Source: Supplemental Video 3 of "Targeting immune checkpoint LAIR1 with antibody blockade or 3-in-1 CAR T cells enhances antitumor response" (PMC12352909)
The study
The authors ask what LAIR1, a collagen-binding inhibitory receptor found mainly on M2-like macrophages, does in tumours. Here they co-culture human T cells, M2-like macrophages and glioblastoma cells in a 3D model based on 3D-printing technology and film them live, with a LAIR1-blocking antibody or control IgG (5 μg/ml, daily).

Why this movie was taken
It belongs to a set of four. Videos 1 and 2 use CAR T cells directed at CD70; Videos 3 and 4 use non-antigen-specific (NAS) T cells. By order, this one is most likely NAS T cells with control IgG, but the IgG or antibody assignment is inferred, not printed. M2-like macrophages are green, T cells red, and CD70+ U87 tumour cells blue-white, seeded at 5:1:2.5 (macrophages : T cells : tumour cells). T cells and macrophages come from the same human blood sample. Single panel; the printed clock runs from 0 to 107 h, about one frame per hour. Scale bar 100 µm.

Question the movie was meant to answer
How do T cells without tumour specificity move and contact macrophages and tumour cells over several days, and what happens to the tumour spheres and each cell population?

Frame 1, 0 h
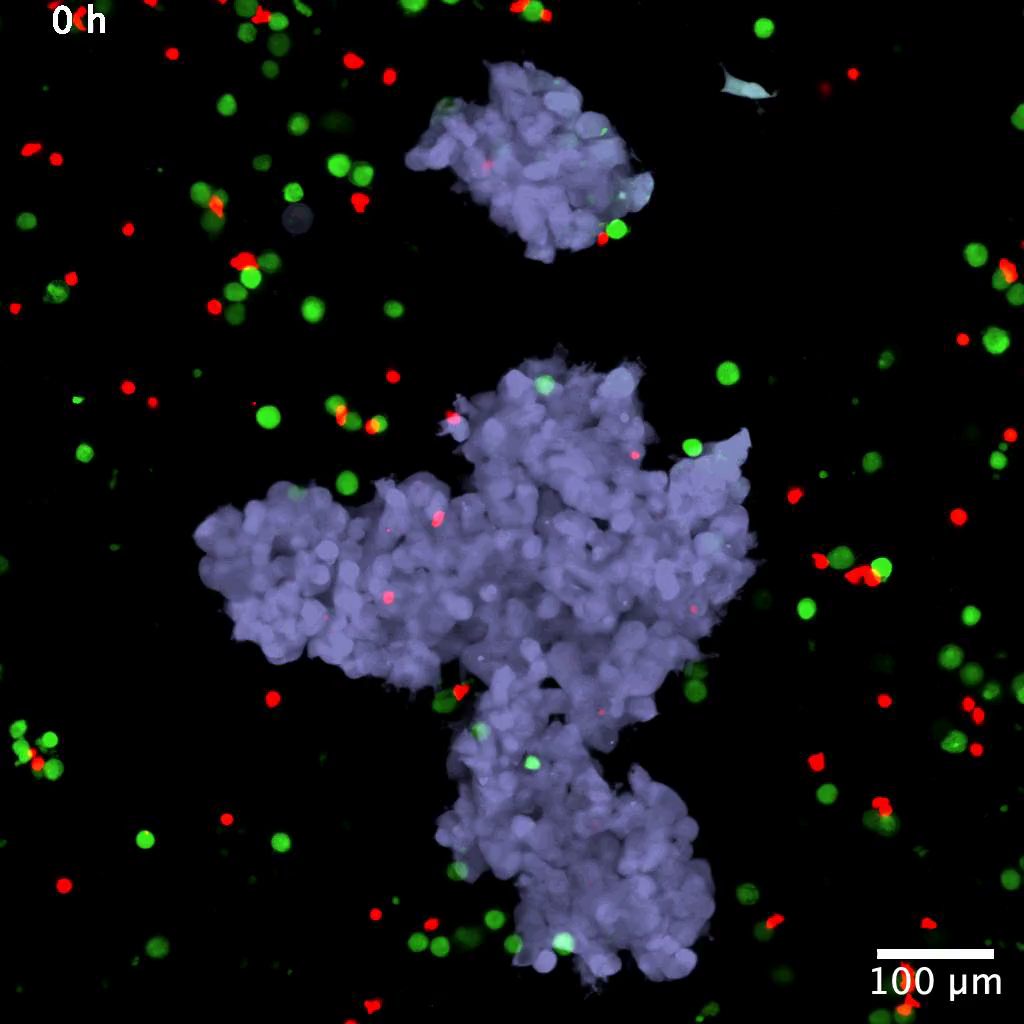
This culture rebuilds a small piece of glioblastoma's immune environment in 3D. CD70+ U87 cells form the tumour, M2-like macrophages supply the suppressive myeloid side, and T cells from the same donor as the macrophages serve as potential killers. Normally a T cell crawls, samples surfaces briefly, and stops to release perforin and granzyme only where its receptor is triggered. These T cells lack a CD70 receptor, so they should mostly scan, although U87 comes from another person and some alloreactive killing is possible. LAIR1, found mainly on the macrophages, binds collagen and signals inhibition through its ITIM motifs. With control IgG, the likely condition here, that pathway stays available, so the movie probes baseline T-cell behaviour and tumour fate.

At 0 h the tumour is intact and cohesive: U87 cells are packed into a large lobed mass and a smaller separate island, with fine protrusions at some edges. Macrophages are mostly round and unspread, probably because they were seeded recently. T cells are smaller and often irregular, and several already touch macrophages in pairs or small clusters. Most immune cells remain outside the tumour. The few overlapping it may lie above, below or inside, so infiltration cannot yet be claimed.

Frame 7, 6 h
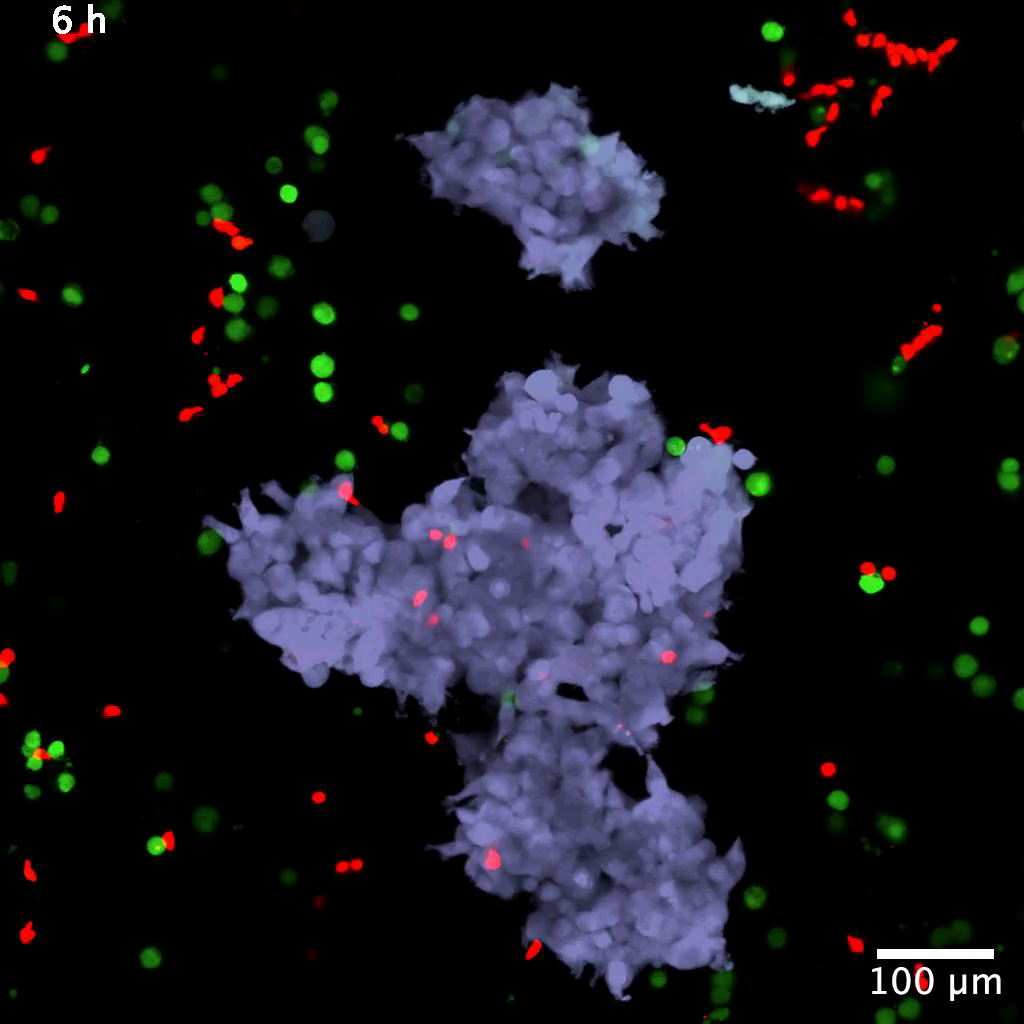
The T cells have become motile, while the tumour remodels without being killed. Many T cells have changed from compact to elongated, and those over the tumour shift position hour by hour, which fits crawling and brief sampling. From about 3 h, T-cell signal gathers in a region away from the main mass and becomes beaded strings by 5–6 h. These could be cells following one another along matrix paths, or single fast cells recorded repeatedly during one z-stack, so they should not be counted as proliferation.

T-cell contacts with macrophages vary: the cluster far out beside the large mass keeps its T cell throughout, whereas a tight pair above the tumour's long lobe separates after 3 h. Macrophages stay round and mostly peripheral, suggesting little adhesion or polarised crawling.

U87 cells extend pointed protrusions as the long lobe retracts slightly and small gaps open. Actin-driven spreading and contractility probably explain this; there is no visible loss of tumour mass.

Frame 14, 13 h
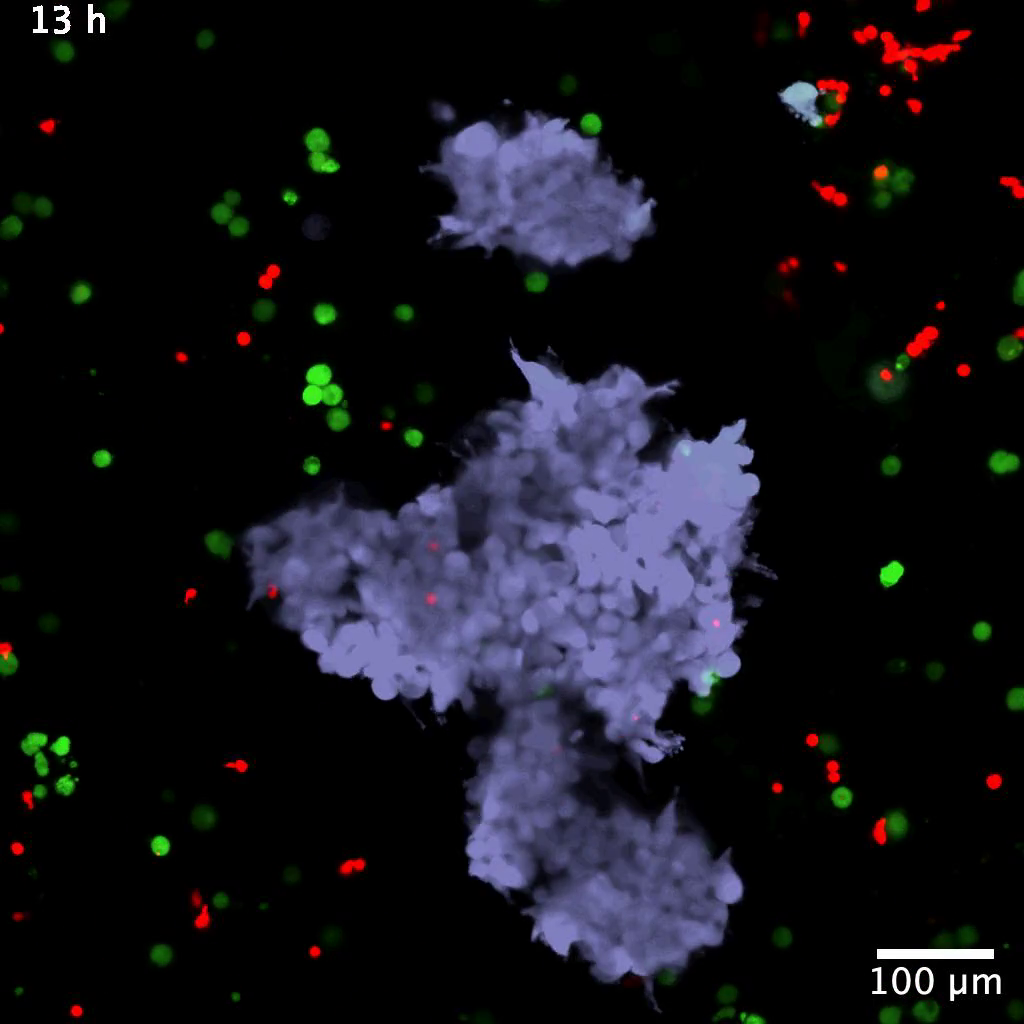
The tumour probably holds its size, because most of its apparent shrinkage goes with a loss of focus. From about 11 h the U87 cells of the side lobe, neck and lower lobe dim and blur while those on the opposite flank stay crisp, and the visible area falls about 10% between 6 and 13 h. That pattern fits a tilted sample slipping out of the imaged depth better than contraction or killing. One retraction looks real: the tip of the side lobe had drawn in by roughly 35–40 µm at 9 h, while still sharp, probably through actomyosin tension. Edge cells still extend protrusions.

T cells keep sampling the tumour without settling. Several remain over it through 11 h, but only a few, mostly faint, are visible there at 13 h; they may have left or moved in depth. Away from the tumour, many have rounded up, suggesting slower crawling. The long-lived T cell–macrophage cluster has now lost its T cells, so that contact was also reversible.

Macrophages stay round, yet a small group joins a neighbour between 10 and 11 h, by migration or passive displacement. Near the T-cell strings, T cells and a macrophage now crowd a lone U87 cell, which changes shape but keeps its label.

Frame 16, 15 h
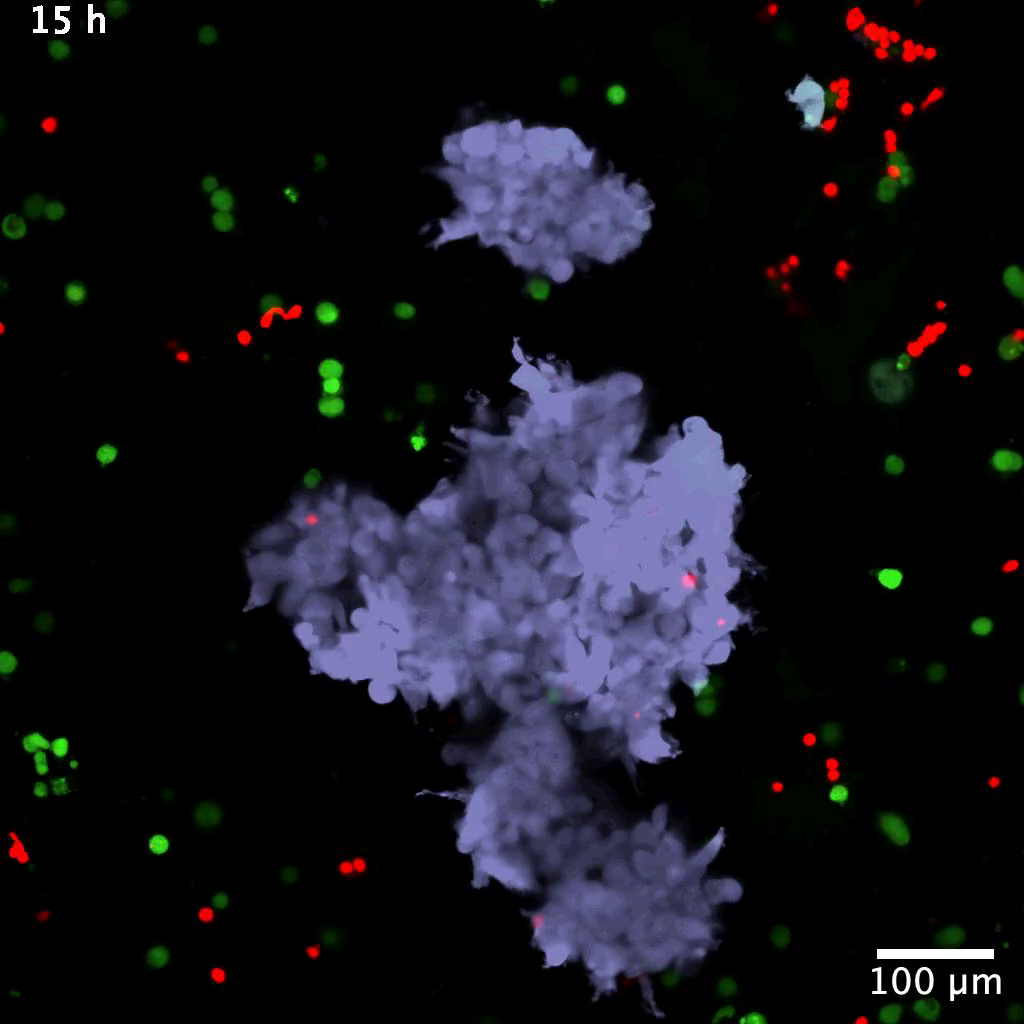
The T cells are still visiting the tumour without building up on it, which is what scanning without a triggered receptor should look like. The faint T cells over the mass at 13 h are not in those places at 15 h. Instead one appears over the side lobe, a brighter one over the opposite flank and one at the lower lobe's edge, so traffic continues. A much smaller spot on that flank stays fixed for all three frames and may be an arrested cell or a fragment. Next to the macrophages, a T-cell pair becomes a curved, beaded trail reaching one of them, probably renewed crawling.

The lone U87 cell narrows and bends beside several persistent T cells and a macrophage, and still has small processes. It keeps its label, so contact has not yet become visible killing.

In the main mass, U87 cells send a thin process from the neck, and overall size holds. The side lobe looks hollow and the neck dark, but the cells there are out of focus, so no gap can be claimed. Most macrophages stay round, though one at the neck elongates briefly at 14 h and one near the tumour turns lumpy, perhaps blebbing.

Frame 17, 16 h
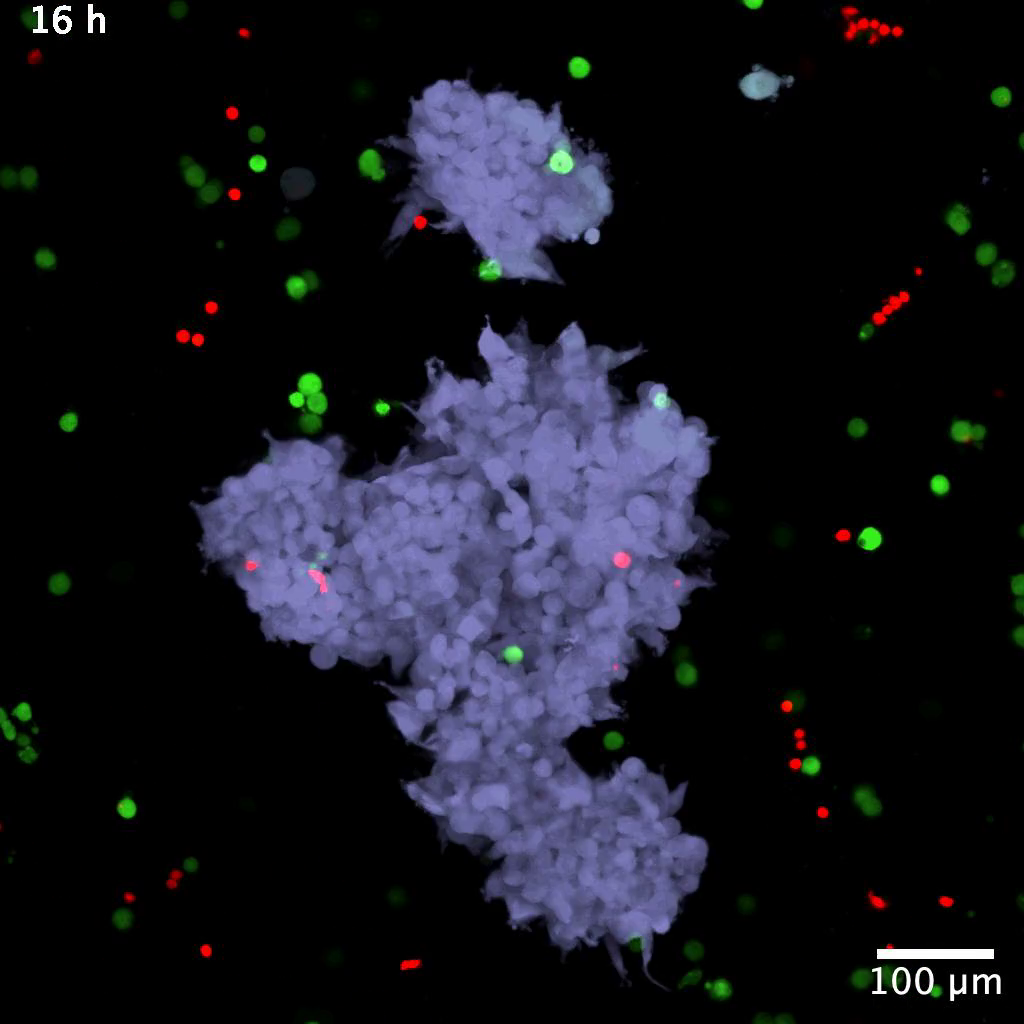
The tumour is intact and still being visited by T cells. The whole field shifts by about 45 µm and the focal depth changes at this step. Two of the companion videos also jump at this hour, so the cultures were probably handled, perhaps for the daily treatment. U87 cells that looked blurred now resolve as individual rounded, tightly packed cells, and the visible area returns to its 0 h value. The filled side lobe and fuller neck are therefore not sudden growth; the tumour simply never shrank much.

T-cell signal outside the tumour halves in this single step. Handling or depth is a likelier cause than sudden death or departure. Allowing for the shift, the bright T cell on the flank has moved roughly 30 µm, while the smaller spots there stay nearly fixed. Two T cells lie over the side lobe, one elongated beside small macrophage-label fragments, possibly debris or part of a macrophage.

The lone U87 cell loses its T cells and neighbouring macrophages together, so this is probably not active detachment. It is now oval with small blebs but keeps its label, so stress is possible and killing unproven.

The macrophage over the main mass was faintly present before and is mainly better focused. A T-cell string persists beside its macrophage as distinct beads, favouring several slow cells over one fast one.

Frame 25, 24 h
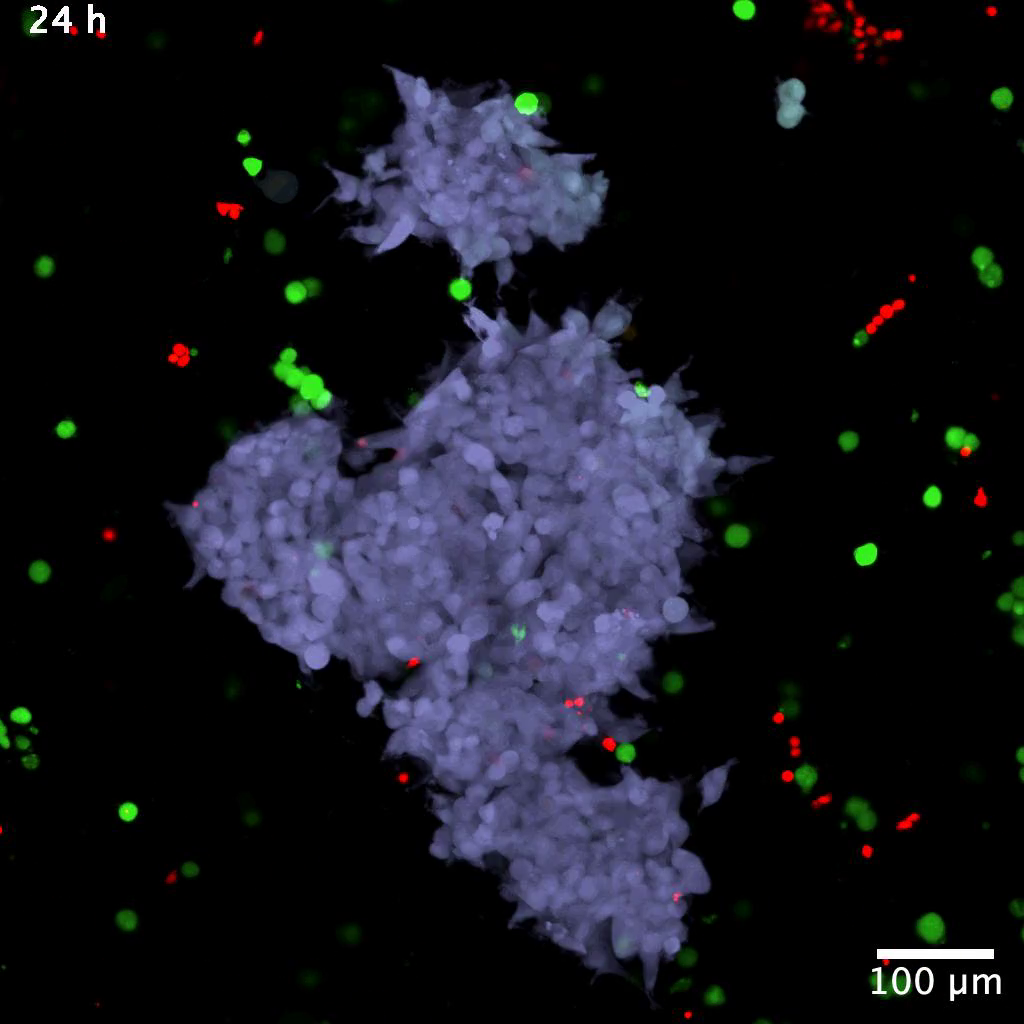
The tumour is spreading rather than being destroyed. Its projected area grows by about 11% between 16 and 24 h, in both the main mass and the island, as U87 cells send out more pointed processes, probably by actin-driven protrusion. Flattening and cell division could both contribute. From about 21 h a spindle-shaped cell projects away from the lower lobe beside the notch. The lone U87 cell rounds up, then becomes two similar bodies at 24 h. This looks like division, so the blebbing I read as possible stress was not the start of its death.

T cells keep visiting the neck, and by 23 h enter the cleft beside the side lobe, with no matching tumour loss. Far from the tumour, the T-cell cluster near the lone U87 cell steadily expands and loosens; proliferation, recruitment or repeated z-stack capture could each explain this, while the neighbouring string barely moves.

A macrophage trio travels toward the side lobe with a T cell beside it and merges with the group there by 24 h. Because its cells stay rounded, towing by the T cell or drift is as plausible as crawling.

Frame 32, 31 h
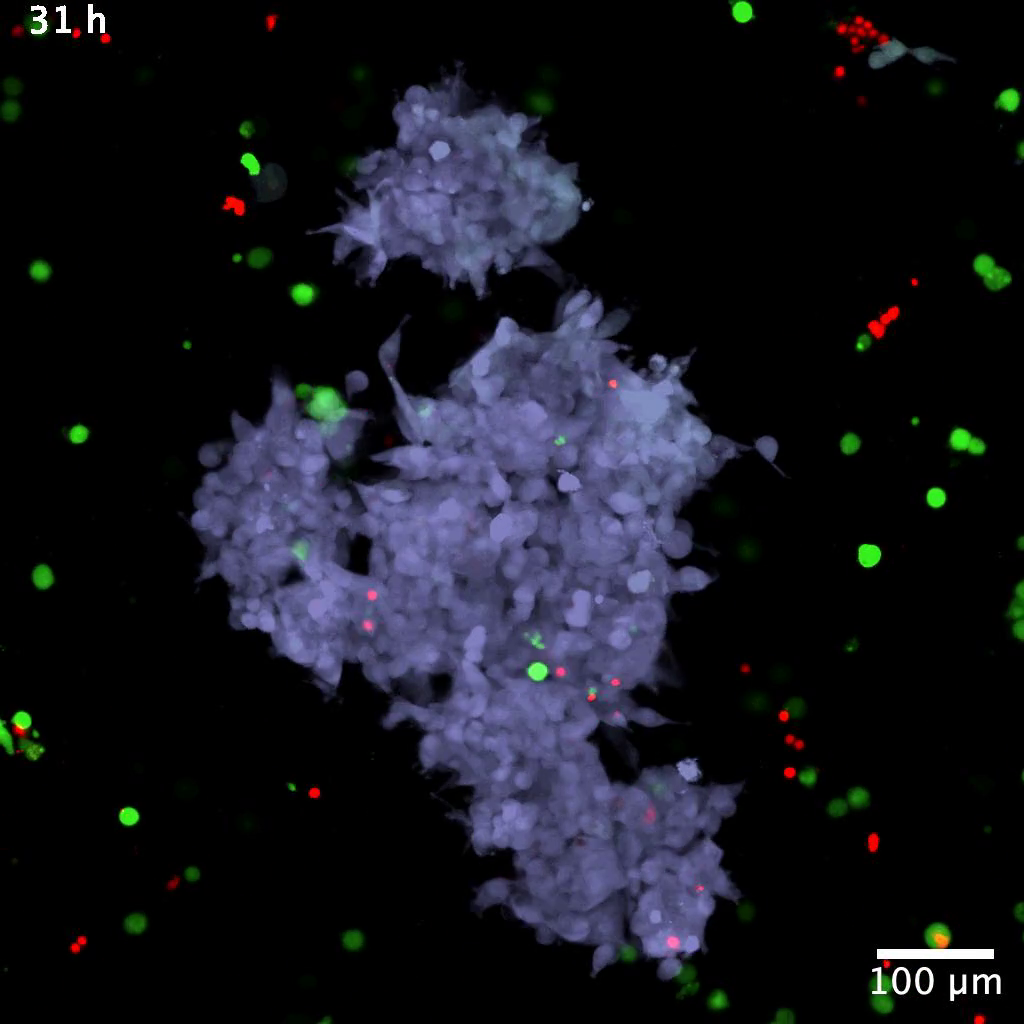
The tumour is loosening into separate lobes and losing a few cells, but its overall size holds. The cleft beside the side lobe deepens, and from 28 h gaps open along its junction with the main mass. U87 cells beside them stretch into spindles, suggesting that contractility and migration are outpulling cell-cell adhesion. A cell at the opposite edge rounds up on a thin tail, as if detaching.

Several U87 bodies turn rough or fragmented, probably dying: one at the side lobe's lower edge at 26–27 h, a patch within that lobe from 27 h and one on its outer edge at 30 h. Another beside the lower notch is rough at 27 h, when a T cell overlapping a macrophage lies next to it. It then looks compact and is rough again at 31 h. T-cell killing is possible there, but one hourly frame cannot prove it.

T cells now keep up a presence at the neck, where a macrophage joins them from 28 h; two more appear at the side-lobe junction by 29 h, and the tissue there stays intact.

The lone U87 pair moves up to the T-cell cluster and is three or four bodies by 28–29 h, some overlapped by T cells. By 31 h three remain, one elongated, so they are viable; further division or a joining neighbour could explain the increase.

The macrophage group settles against the side lobe and blurs, probably moving in depth.

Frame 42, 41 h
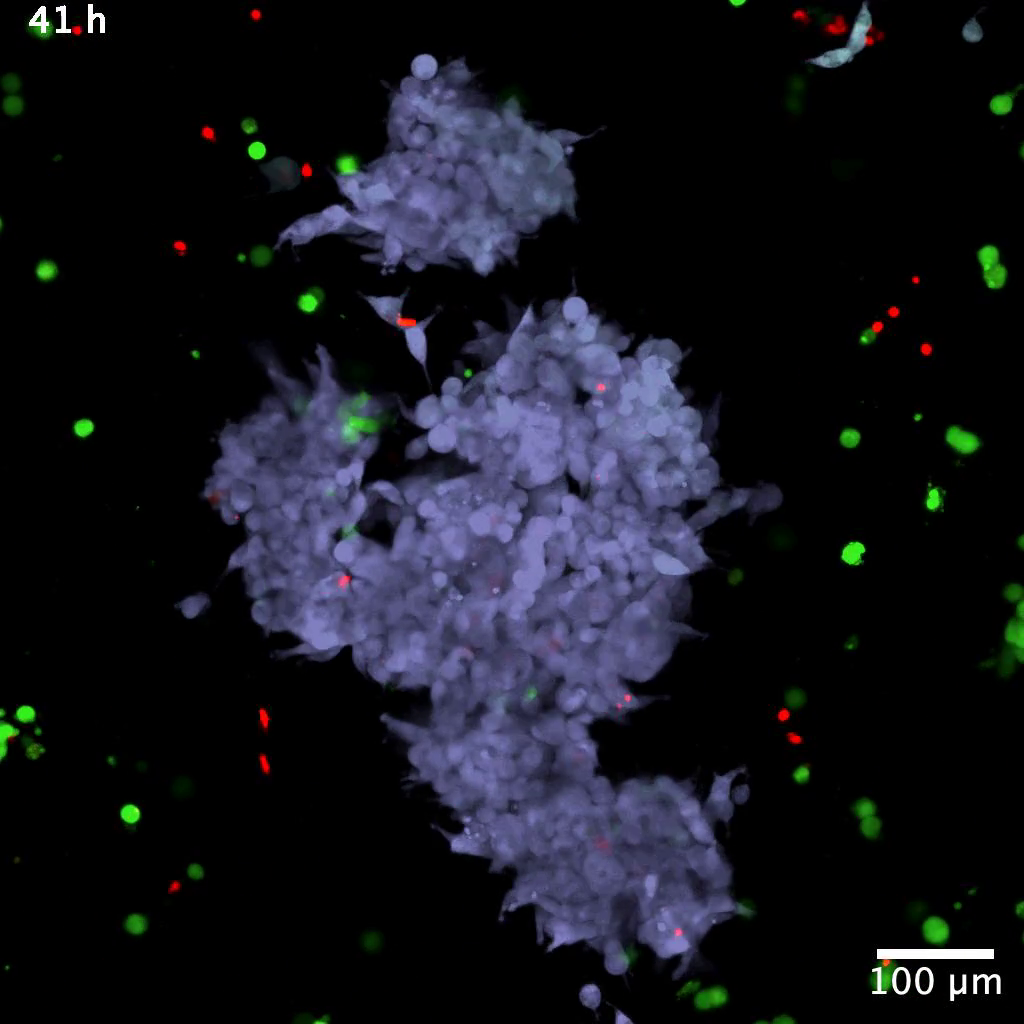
The tumour is now shedding single cells while its body stays intact. The spindle U87 cell beside the cleft is pulled clear by 36 h. By 37 h there are two bodies there, from division or a joining neighbour, and both are spread and labelled at 41 h with a T cell between them, so no killing is visible. U87 cells also leave the side lobe and lower lobe, but the tailed cell I thought was detaching is still tethered. Loosening runs both ways: the side-lobe gap persists while the smaller one at the neck closes.

At the side lobe, macrophages finally spread, sending out long processes at 34 h just after a T cell comes alongside, then staying irregular. Adhesion to the tumour could explain this as well as that contact. The round macrophage at the neck dims and blurs from about 36 h and only a small fragment-sized signal is left by 41 h, through a move in depth or death.

T-cell visits stay brief, except for one T cell parked in the lower lobe without local tumour loss. Outside, T cells overlap the outlying U87 group at 37–39 h, yet its cells are labelled and stretched at 41 h. The T-cell cluster then thins, and T-cell signal outside the tumour falls by about 30% over this interval.

